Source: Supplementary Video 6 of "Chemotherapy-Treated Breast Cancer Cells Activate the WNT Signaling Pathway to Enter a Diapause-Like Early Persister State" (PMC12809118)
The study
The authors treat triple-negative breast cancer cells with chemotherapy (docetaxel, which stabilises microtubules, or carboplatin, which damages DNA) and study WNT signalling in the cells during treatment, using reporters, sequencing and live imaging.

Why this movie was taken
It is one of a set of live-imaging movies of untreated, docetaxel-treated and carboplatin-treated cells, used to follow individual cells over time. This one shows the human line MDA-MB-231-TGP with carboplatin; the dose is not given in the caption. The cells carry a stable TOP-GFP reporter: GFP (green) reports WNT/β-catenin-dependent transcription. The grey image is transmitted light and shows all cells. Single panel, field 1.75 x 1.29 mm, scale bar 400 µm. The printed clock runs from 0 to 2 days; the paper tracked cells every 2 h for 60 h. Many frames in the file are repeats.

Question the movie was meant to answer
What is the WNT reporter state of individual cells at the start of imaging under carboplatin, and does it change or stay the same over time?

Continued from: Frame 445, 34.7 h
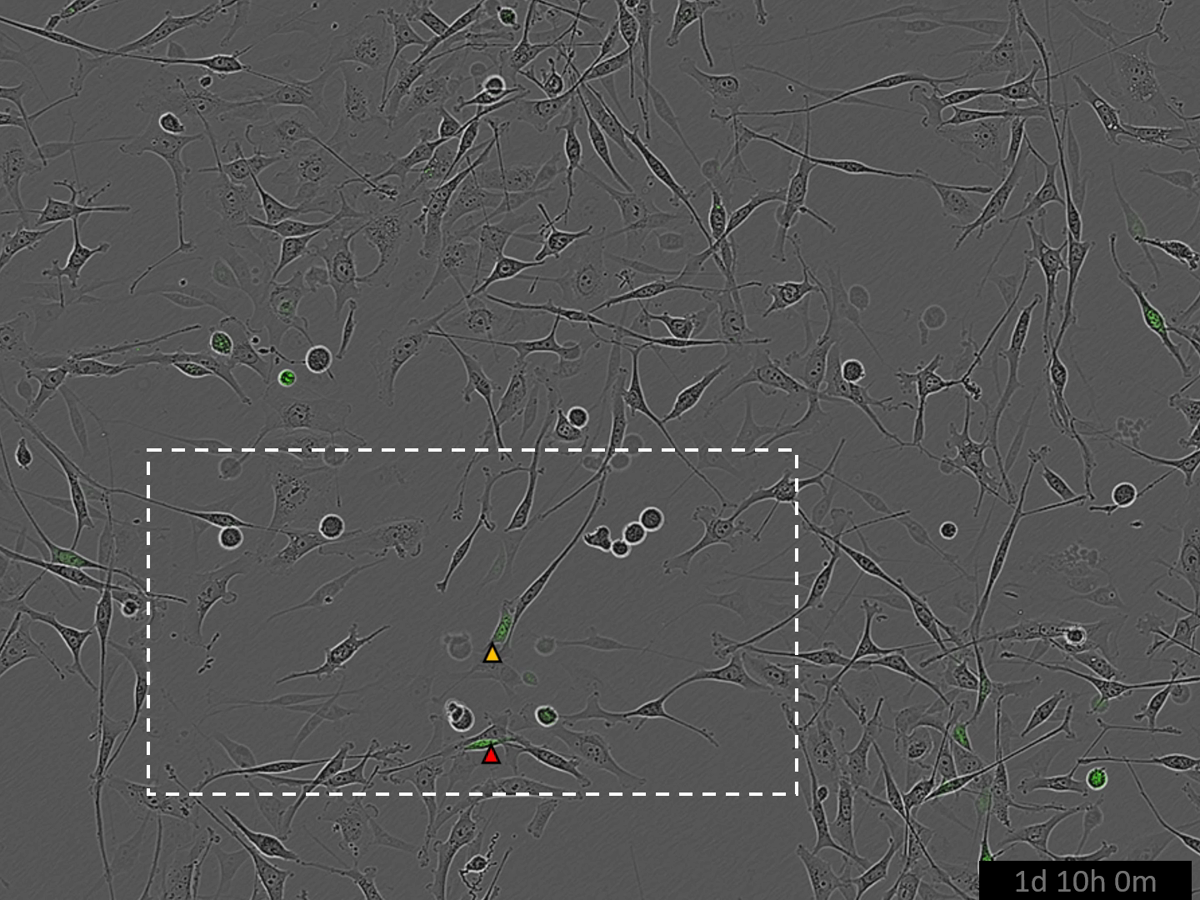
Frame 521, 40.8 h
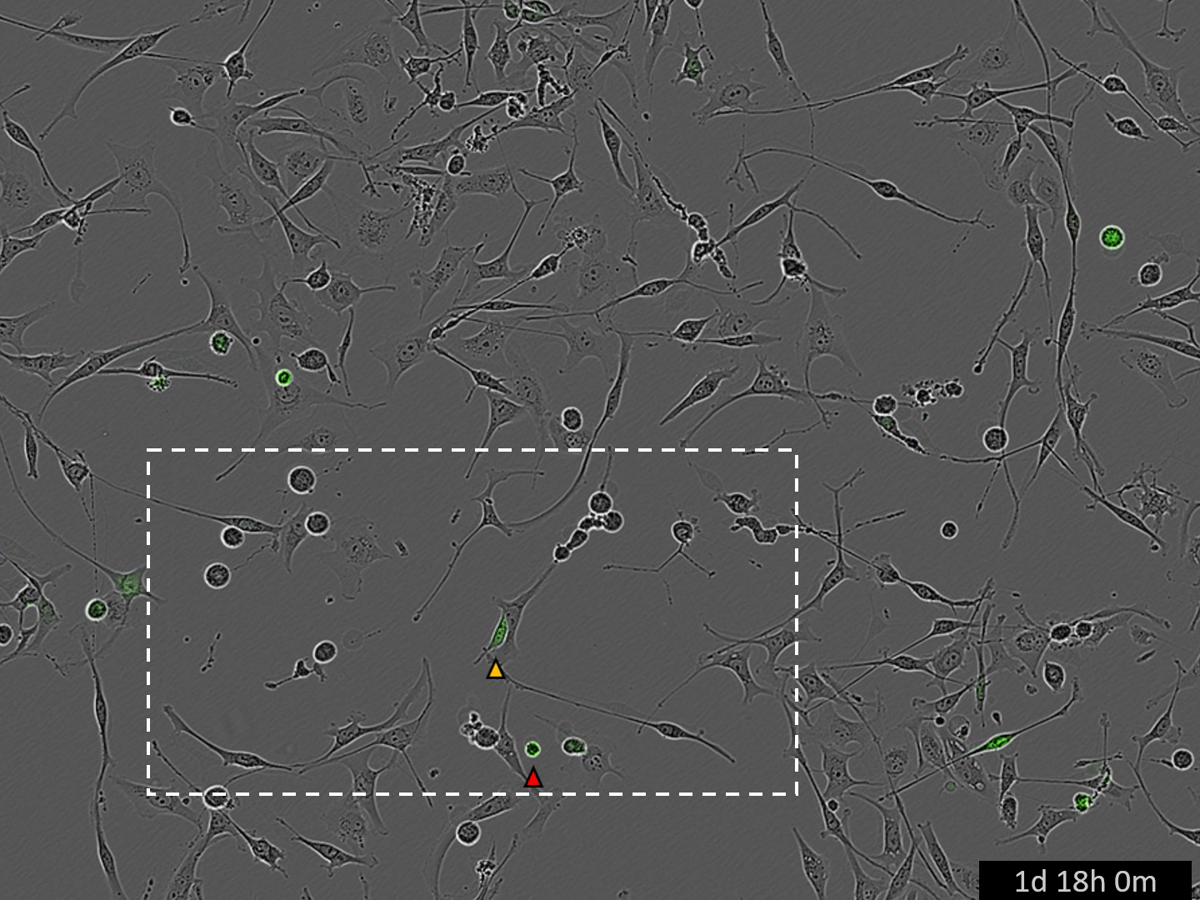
The two marked WNT-high cells now part ways. Between 34 and 36 h the lower one lets go of its spindle shape and contracts into a small bright sphere, still tapered on one side at 36 h and fully round by 38 h. It stays round at 42 h, undivided and much smaller than the other spheres, so apoptotic shrinkage is more likely than mitosis. It keeps TOP-GFP, but concentrated, long-lived GFP no longer proves ongoing β-catenin/TCF transcription. The upper cell remains adherent and GFP-positive, now for 28 h.

Death under carboplatin is becoming clear. A GFP-negative spindle in the outlined area breaks into a beaded string between 36 and 38 h and shrivels to a remnant without re-spreading, unlike cells that bleb on leaving mitosis. It dies from a spread, interphase-like state, as most cisplatin-treated head and neck cancer cells did in other work (PMC5029634). Unrepaired crosslinks probably trigger the caspases.

WNT-high cells are not spared: at lower right a spread GFP-positive cell is lost between 36 and 38 h, leaving compact bodies and traces of GFP; the GFP-positive spindle at the right edge retracts by 38 h and is a sphere by 40 h; a GFP-positive cell at left is blebbed by 42 h. Meanwhile a spindle in a tip-to-tip chain near the right edge, dark through 38 h, shows GFP by 42 h while attached and in place, one of the clearest cases of switching on.

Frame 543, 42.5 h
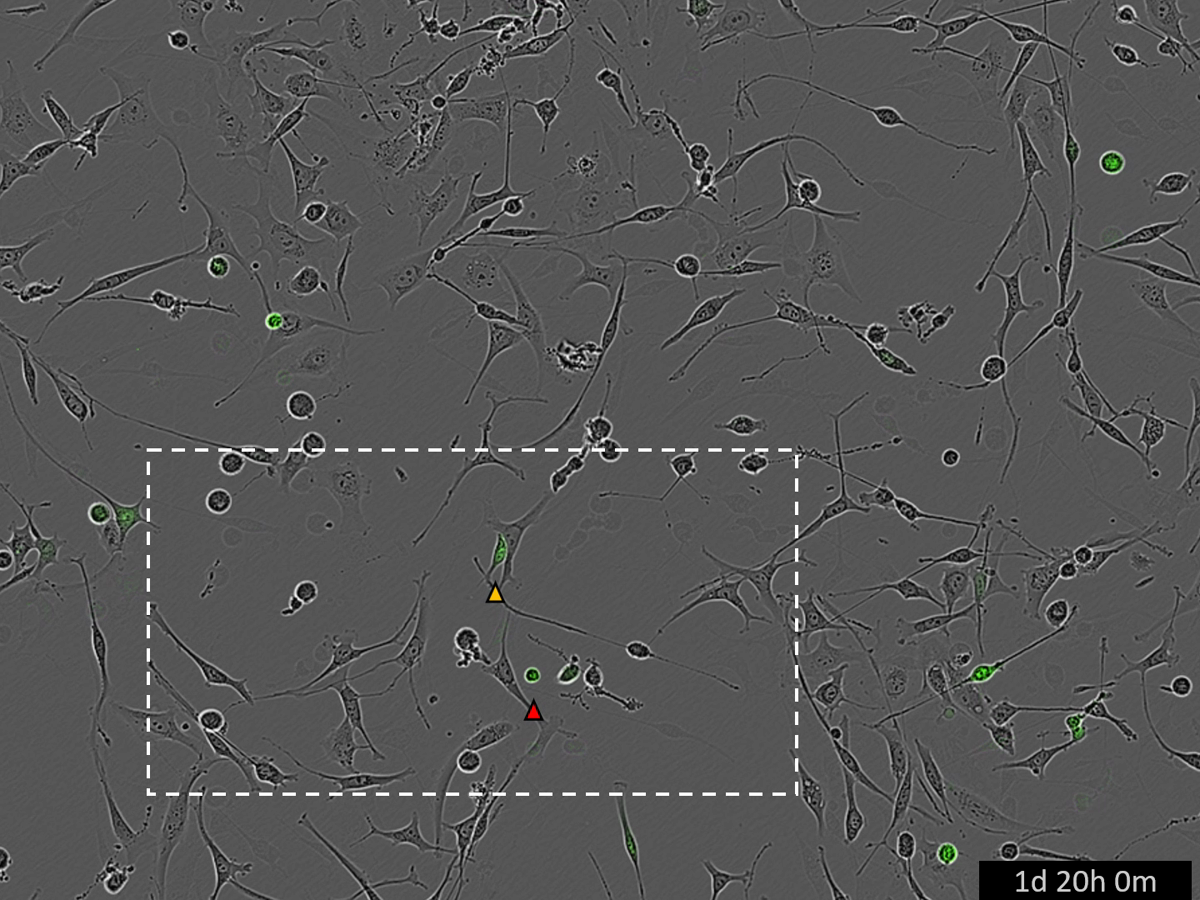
Cells under carboplatin now collapse one by one, while the two marked WNT-high cells hold their separate fates. By 44 h, the upper one is still adherent and TOP-GFP-positive, 30 h after its signal became clear. The lower one remains a small, undivided GFP-positive sphere, round for at least 6 h, which further favours death over mitosis.

Beside the lower marked cell, a flat GFP-negative cell contracts within 2 h into a compact body trailing beaded fibres, which fits caspase-driven actomyosin contraction once a cell commits. Above the outlined area, a GFP-negative sphere turns into a bubbling, granular mass in the same interval. That could be apoptosis, but earlier spheres that looked like this were followed by spread cells, so a failed exit from mitosis is equally possible.

The blebbed GFP-positive cell at left loses almost all its visible GFP but leaves its body behind. A leaky membrane is likely, though thinning or defocus could contribute; either way this is not evidence of WNT switching off. The GFP-positive spindle at lower right is shortening and compacting. In the chain near the right edge, the newly positive spindle keeps brightening while its tip-to-tip partner stays dark. The GFP-positive cells newly visible along the bottom came in with a field shift, so they do not show switching on.

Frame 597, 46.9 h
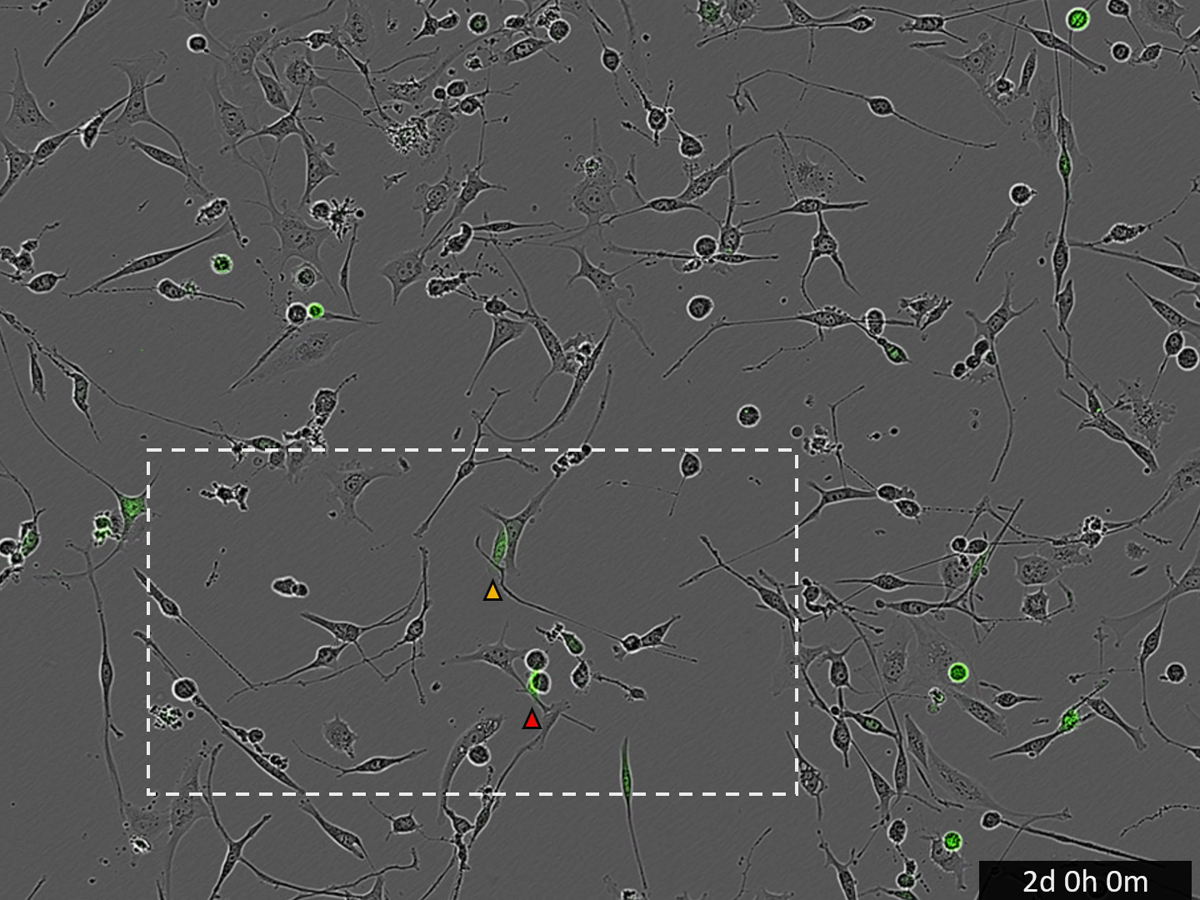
By 48 h, cells that had been round for hours are blebbing in both WNT states. Inside the outlined area, a GFP-negative sphere becomes a cluster of blebs between 46 and 48 h. At the left, a GFP-positive sphere does the same and keeps its signal, while the GFP-positive cell beside it stays spread. Apoptosis is likely for some, but earlier blebbing cells gave way to spread ones and filming stops too soon to tell. Similar reporter output does not dictate one fate; damage load, cell-cycle stage or caspase threshold probably differs.

The upper marked cell remains adherent and TOP-GFP-positive, 34 h after its signal became clear. The spread cell it has touched for many hours, dark through 42 h, now shows diffuse GFP around its nucleus, brightest at 48 h. This may be a late switch, and shared local WNT exposure is possible; uptake of material or light spread from the bright neighbour are weaker alternatives, because earlier contact gave no signal.

At the lower mark, GFP now lies in an elongated body against two mostly GFP-negative spheres. If this is the same cell, it may have re-attached, so apoptosis is less secure; engulfment of a GFP-filled body would look similar.

The compacting GFP-positive spindle at lower right is a sphere by 46 h. The GFP-positive spindle above it, positive for many hours, stays attached.

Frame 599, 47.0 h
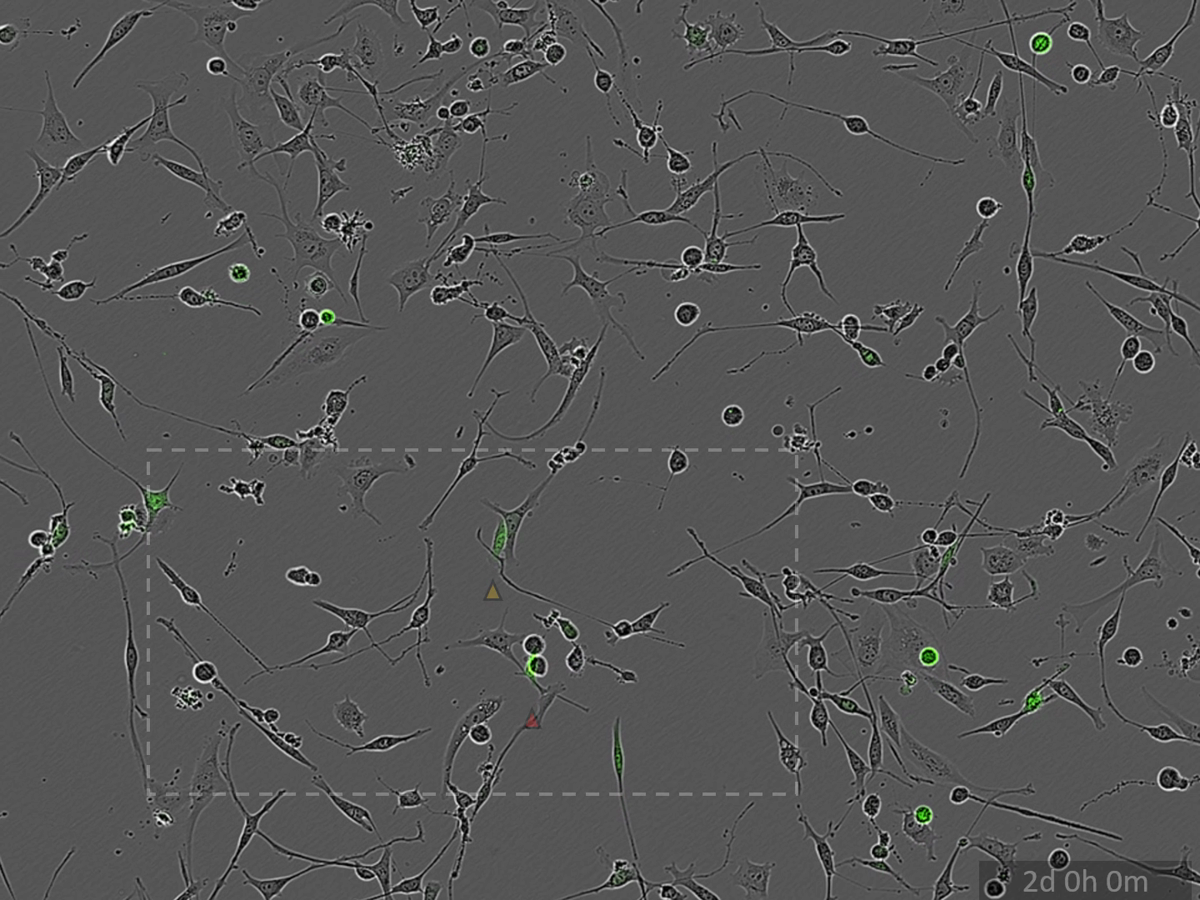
The cells have had no further biological time: the clock still reads 2 days and each keeps its shape, contacts and TOP-GFP state, so both marked outcomes stand. Neighbours seem to draw together, and others appear at the edges, only because the view is zooming out.

The end state is mixed under carboplatin. Spindles with very long, thin processes and broad flat cells remain attached beside spheres and blebbed remnants. Some processes are beaded, which fits retraction or breakdown, though a still image cannot tell which.

GFP pattern also matters. It fills the marked upper cell, but is patchy in a bright cell at lower right and only a dot in a GFP-negative sphere. Free GFP should spread through the cytoplasm, so patches could reflect blebbing, autofluorescence or engulfed debris, and a dot alone should not count as WNT switching on.

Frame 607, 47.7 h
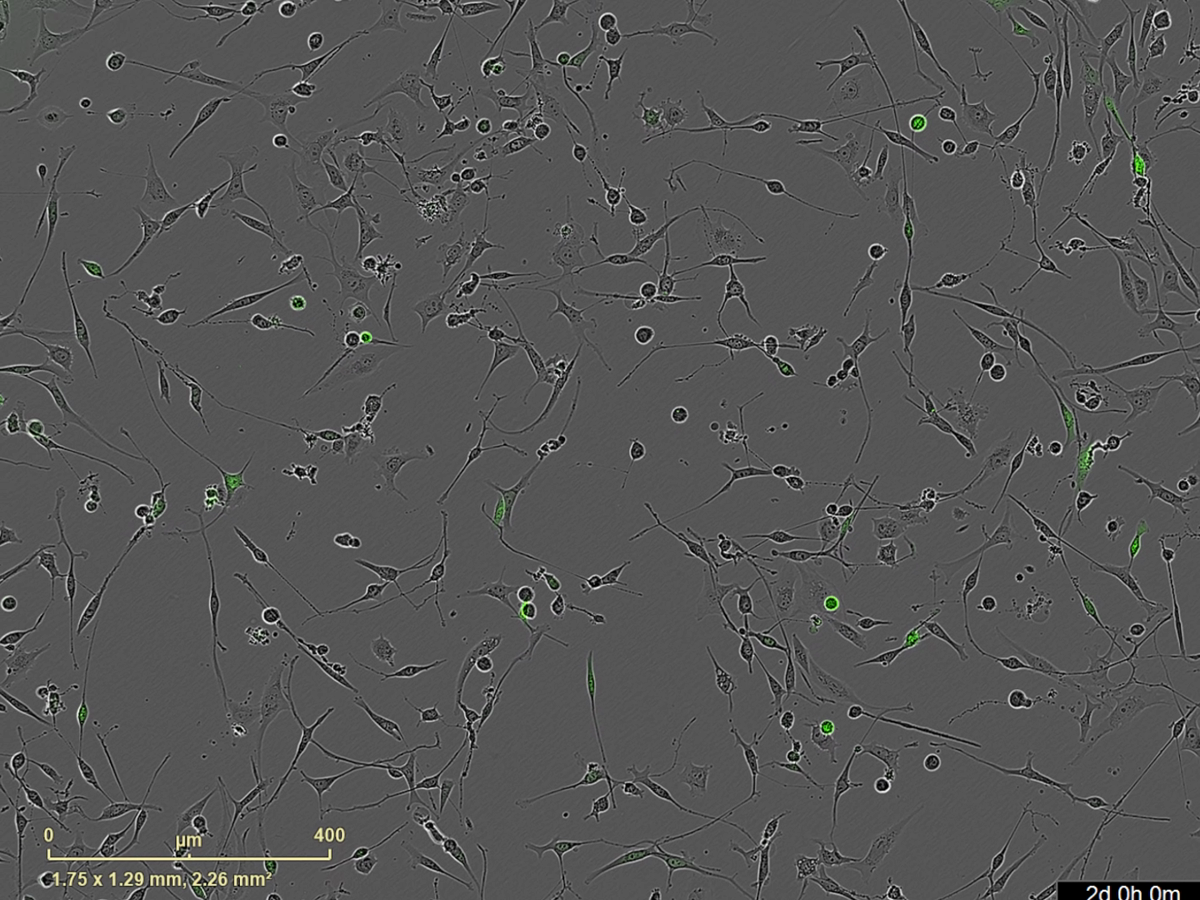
The cells have had no further biological time: the clock still reads 2 days and only the view widens, so cells appearing at the edges have not migrated in or switched on.

The whole field can now be compared with the start. At the same brightness cut-off, about six objects carried TOP-GFP then and roughly forty do now, still a minority of cells. Together with cells that stayed attached while gaining signal, this favours some cells gaining β-catenin/TCF output under carboplatin. Long-lived GFP, compaction, debris, division of positive cells and the field shift could also raise the count. In the untreated companion film the count rises too, from about six to under twenty in a field that becomes much denser. Gaining WNT output therefore does not require the drug; carboplatin may increase its frequency or enrich for it, but one field per condition cannot settle that.

Many GFP-positive cells are still attached and elongated, but several are spheres or blebbed, so WNT-high cells do not escape damage. Several positive cells lie near one another along the right edge, possibly sisters or cells sharing a local WNT source. Close GFP-negative neighbours suggest that any such cue acts unevenly, probably because cells differ in responsiveness.

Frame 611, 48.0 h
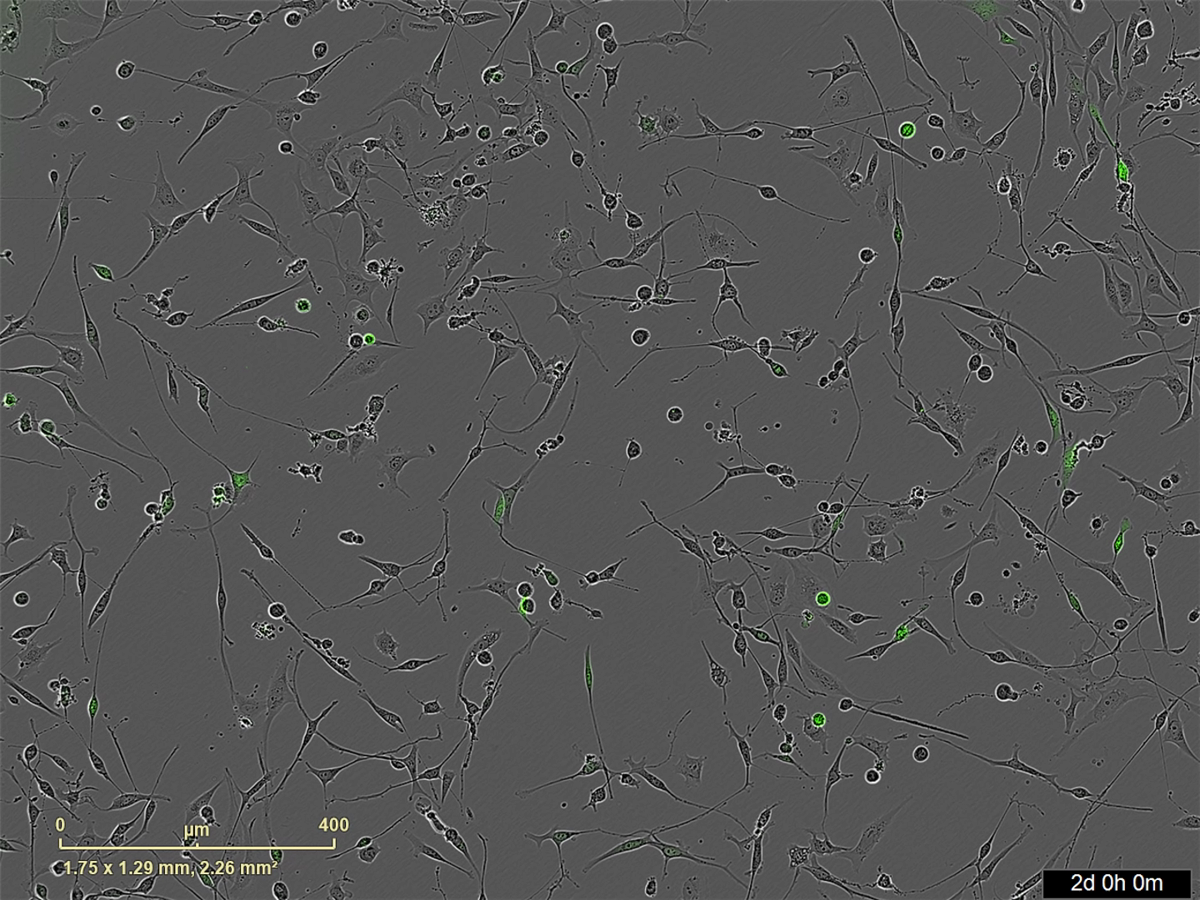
The cells have had no further biological time: the clock still reads 2 days, and each keeps its shape and TOP-GFP state while the view finishes widening.

The right side of the field shows how local both outcomes are. In a chain of spindles joined nearly tip to tip, the cell that switched on around 40–42 h carries clear GFP while the next does not, so contact has not equalised WNT output there. Two bright GFP-positive cells remain elongated against blebbed, possibly dying neighbours. In zebrafish epithelium, dying stem cells release WNT8a-bearing apoptotic bodies that activate WNT signalling in neighbours that engulf them (PMC6400930), but GFP-negative survivors also lie beside such remnants here, so proximity alone does not explain who is positive.

For the movie's question, the two GFP-positive marked cells trace back to a rounded cell that was GFP-negative through 8 h and faintly positive at 10 h, and they are probably its daughters. That is most likely one WNT-low to WNT-high change passed through a division, not two independent switches, and it began in a cell other than those marked at 0 h. Gains in attached cells elsewhere support switching over simple survival of positive cells. Slow GFP turnover, weak early signal and 2 h sampling still limit that conclusion.

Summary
These mesenchymal breast cancer cells crawl singly and touch only loosely. TOP-GFP reports β-catenin/TCF transcription with a delay, and stable GFP can outlast it. At 0 h most cells were attached spindles, and only a handful had visible GFP. During the first 18 h under carboplatin, cells kept crawling and some divided, probably because they had already passed the drug-sensitive part of S phase.

A rounded cell with no GFP at 6–8 h turned faintly positive at 10 h and re-spread by 12 h. Two GFP-positive cells emerged there, one clear at 14 h and the other faint at 16 h and clear by 22 h. They are probably sisters. Many cells then rounded for hours. Some blebbed and spread again, as cells leaving a delayed or failed mitosis would; others, clearly from 36–38 h, collapsed into beaded remnants, as expected if unrepaired crosslinks trigger apoptosis. The lower marked cell rounded at 36–38 h and its fate is uncertain; the upper was still attached at 48 h. By then roughly forty GFP-positive objects were visible, still a minority, in spread, round and blebbed cells.

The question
Most cells start without clear GFP and stay that way, some positive cells keep their signal, and some negative cells become positive. The upper marked cell is clearly positive from 14 h to 48 h, and the lower from 16 h until it rounds, with GFP still present afterwards. Elsewhere, attached cells gained GFP in place: a triangular cell from 14–16 h, a spindle in a tip-to-tip chain at 40–42 h, and the upper marked cell's neighbour at 44–48 h. This favours WNT-low cells becoming WNT-high over simple survival of positive cells.

The arrows change cells between 10 and 12 h, and one does so again between 14 and 16 h, so the cells marked at 0 h are not the ones that turn positive. Other limits are faint signal near detection, slow GFP turnover and 2 h sampling. Marked cells in the untreated companion film also gain GFP, from about 22 h, so switching does not require carboplatin. The rise in positive objects was larger here (about six to forty, against six to under twenty), but one field each cannot prove a drug effect. The area covered by cells stopped growing after about 28–34 h here while it roughly doubled in the untreated film.

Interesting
First, some cells stay round for many hours; the original GFP-positive cell did so from 10 h to 48 h without dividing or fragmenting. Others blebbed and then spread. They could be detached but alive, arrested in mitosis, slipping out of it or dying slowly. I am confident of the prolonged rounding, not its cause. A DNA-histone label, a caspase-3/7 dye and replating would separate these.

Second, touching cells often differ in TOP-GFP, even in tip-to-tip chains at 48 h. This suggests differences in responsiveness, or in reporter silencing, rather than ligand exposure alone. In other work, the same line with a similar reporter was also mixed without chemotherapy (PMC13194965). Adding WNT3A or a GSK3 inhibitor, with β-catenin staining, would test it.

Third, by 48 h many attached cells have very long, thin, sometimes beaded processes. Failed tail retraction, altered Rho signalling or early degeneration could explain this. I am moderately sure it increased. Density-matched untreated cells, with actin and microtubule imaging, would test it.

